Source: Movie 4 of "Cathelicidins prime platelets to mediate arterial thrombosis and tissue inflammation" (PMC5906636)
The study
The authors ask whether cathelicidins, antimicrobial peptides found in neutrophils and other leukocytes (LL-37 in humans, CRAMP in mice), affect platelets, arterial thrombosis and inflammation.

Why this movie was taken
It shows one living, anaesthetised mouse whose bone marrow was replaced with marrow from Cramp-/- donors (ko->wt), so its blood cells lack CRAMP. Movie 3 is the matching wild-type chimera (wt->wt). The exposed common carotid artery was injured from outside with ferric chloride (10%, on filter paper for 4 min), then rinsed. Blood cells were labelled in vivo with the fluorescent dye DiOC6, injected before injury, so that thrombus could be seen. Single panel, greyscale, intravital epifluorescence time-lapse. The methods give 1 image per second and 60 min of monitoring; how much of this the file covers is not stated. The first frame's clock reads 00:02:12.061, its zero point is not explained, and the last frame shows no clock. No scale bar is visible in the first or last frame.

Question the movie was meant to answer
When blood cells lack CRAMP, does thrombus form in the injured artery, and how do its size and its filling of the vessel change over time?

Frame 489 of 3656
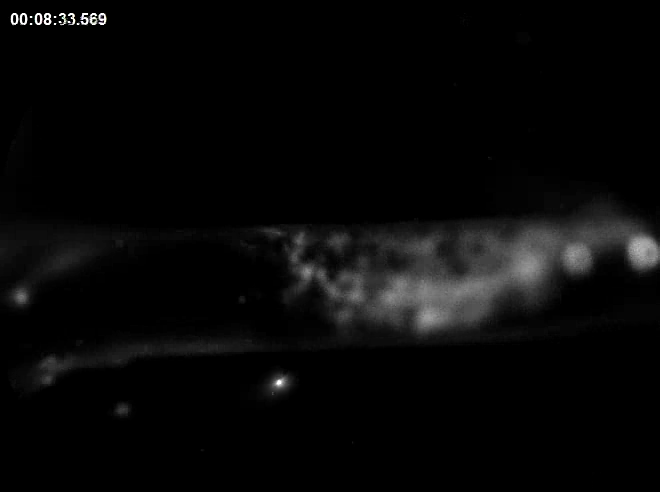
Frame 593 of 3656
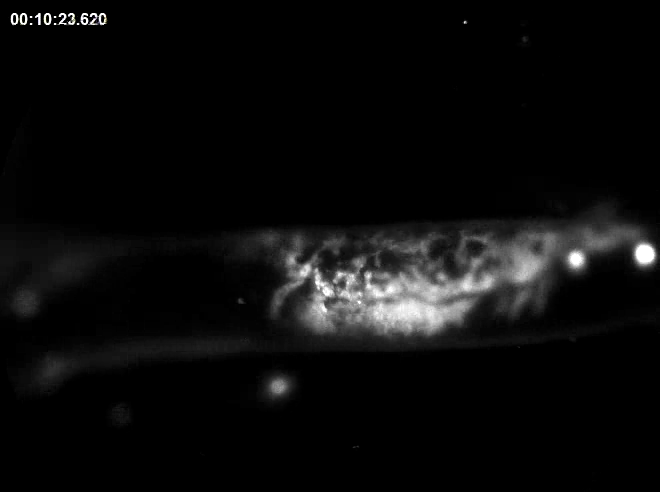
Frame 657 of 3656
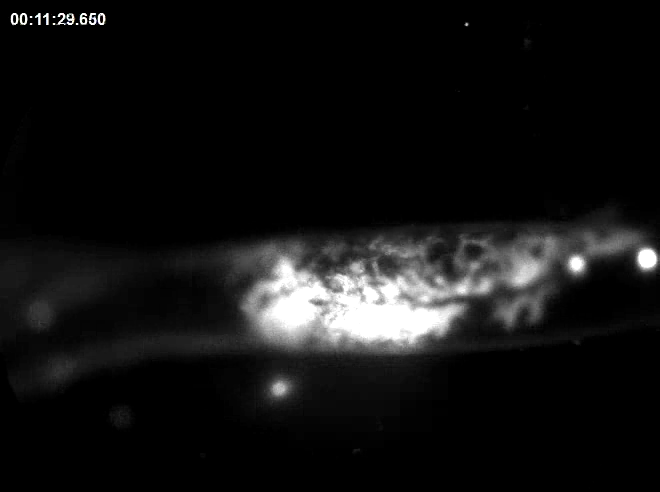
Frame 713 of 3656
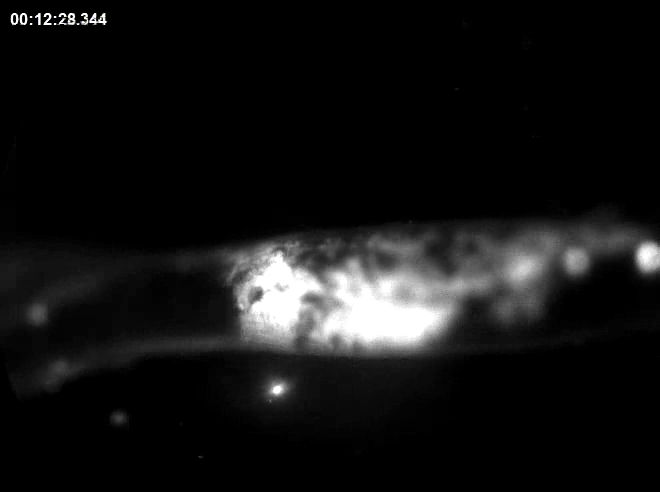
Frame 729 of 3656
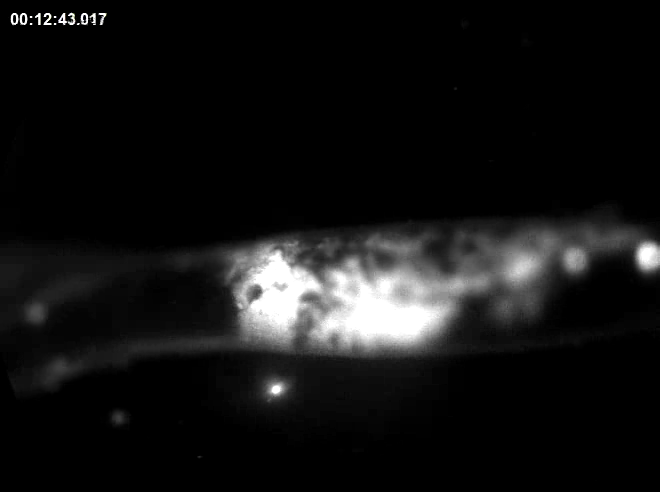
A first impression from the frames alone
The lasting mesh holes may be laid down before the bulk of the clot. Seen: the pair of large holes is recognisable from about frame 531 to the end. A dark space with a bright rim seems to lie in nearly the same place already at frame 330, earlier than the notes place it. Thus platelets may never have filled these sites although dense thrombus grew beside them. Established: ferric chloride is reported to make red cells and their debris stick to the endothelium, and unlabelled red cells look dark here. Inference: the holes may be moulds around red-cell clusters, fibrin-rich zones or unexposed endothelium, so the first minutes set the clot's architecture.

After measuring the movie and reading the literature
Lasting clot holes are mapped out early on
In two filmed mouse arteries, the largest dark gaps in the final clot can be tracked back to the first minutes of filming and stay dark in the frames sampled, so the clot seems to thicken around gaps it rarely fills; what the gaps contain was not tested.

What this movie cannot show comes first. There is no depth, no red-cell, fibrin or endothelial label, and one animal per genotype. The holes' contents, and whether the early pattern causes the late one, are untested. A test for pre-existing shadows split: before any mesh formed, the site of one hole was darker than its flanks and the other was brighter.

The timing claim itself holds and can be pushed earlier. A template of the two large holes is not found in frames 1-43 of Movie 4, but has one clear match from about frame 85 (0.61 against 0.33 for the next best), rising above 0.9 later and moving gradually with the vessel. Thin bright strands outline the same spaces by frames 127-260. Both holes keep roughly 35-45% of the light of their surroundings at most sampled frames while clot light rises fifteenfold; brief rises up to 0.76 at some frames fit blur but do not exclude passing filling.

Across the clot, 16 of 18 late holes stay dark at every testable sampled frame from 211 to 3305, against 42% of shifted positions. In the wild-type chimera the count is 14 of 29, against 15%. The rule is therefore partial. A third hole becomes clear only slowly, only about a third of the gaps at frame 330 survive, and in the wild-type movie the pattern is not above chance before about frame 169, although its largest hole tracks to frame 43. CRAMP loss is not needed for it.

The simplest account is patchy early platelet deposition whose strands thicken while the largest gaps stay platelet-poor. Two things support real gaps over shadows: neighbouring gaps close, and platelet-stained sections of ferric chloride carotid clots in the paper's Supplementary Figures 2a and 3b contain unstained spaces of similar order, although sections can tear. Rough hole size, around 100 um by the Fig. 2a bar, argues against single-cell moulds, not clusters.

The source paper shows the holes in Fig. 2a but the parts searched do not discuss them. The nearest opened paper describes separate platelet pedestals and later red-cell-containing vaults in vein puncture clots, in different fixed animals. What is left as new is following individual gaps in two living arteries. This is a modest addition of a known kind. Next steps are more animals, labels for red cells and fibrin, and depth-resolved imaging.

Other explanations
1. Fixed shadow from deposits in or above the wall (about 18%). For: a near-constant hole/ring ratio is what a shadow predicts, though blur from a thickening rim predicts it too; before the mesh formed, the extrapolated H1 site was already darker than its flanks (median 0.44, range 0.30-0.81 over +-5 px). Against: the H2 site was brighter than its flanks then (1.62, 1.13-2.41); H3's ratio changes threefold; platelet-free gaps occur in stained sections. The haze is tilted and registered only by a bead, so the H1/H2 test is a split result and decides nothing. Hole and distant mesh tile move together within about 3 px while the bead shifts by up to about 18 px against them: the holes are not in the bead's layer, but a shadow within the wall would still move with the mesh.
2. The early dark space is a different one, later replaced (below 3% for H1/H2): unique, gradual track. Applies in part to H3.
3. Noise, compression or focus (below 3%): pre-mesh frames fail to match; holes survive refocusing.
4. Effect of CRAMP loss: not needed, since the wild-type movie also shows persistent holes. With one animal each, the difference between 16 of 18 and 14 of 29 cannot be assigned to genotype.
5. Moulds around red-cell clusters (about 25%, one version of the best explanation): fits vaulted thrombi, but no red cells are visible here. The estimated size argues against a single cell, not a cluster.

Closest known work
Nearest opened: PMC8445961 (Rhee et al. 2021, passages read). Same: 3D electron microscopy of mouse jugular puncture clots shows separated platelet pedestals with gaps at 1 min and a 'Swiss cheese' vaulted clot with red cells in the vaults at 5 min. Differs: vein, puncture, different fixed animals per time. Left as new: following the same individual gaps in a living artery over about an hour, in 2 animals.
PMC4116643 (Li et al. 2013, passages read): ferric chloride carotid model; cites red-cell haemolysis as needed for endothelial denudation; the passages read do not address gap persistence.
PMC5906636 (source, opened): shows the holes and CD41-free gaps without comment.
PMC8384252, PMC9298929 (abstract openings only): reviews; the second states that stroke thrombi have red-cell-rich and platelet-rich areas.
The original reports of red-cell adhesion in this model were not found by search.

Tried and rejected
First hole-ratio script returned no output, rerun as a check. Constant hole/ring ratio as a test of shadow: rejected, both readings predict it. Bead motion: only rules out the bead's layer. Pre-mesh haze: split result (H1 darker, H2 brighter), replacing my earlier reading by eye of a check. Movies 1 and 2: first box caught the clock text, redone, no claim. Dark-spot matching at frames 85-127: too few holes in Movie 4 and not above the null maximum in Movie 3. Nine literature searches (38 and the vault search within these) found no paper tracking individual gaps in a ferric chloride clot; the search covers titles and abstracts of open papers only.

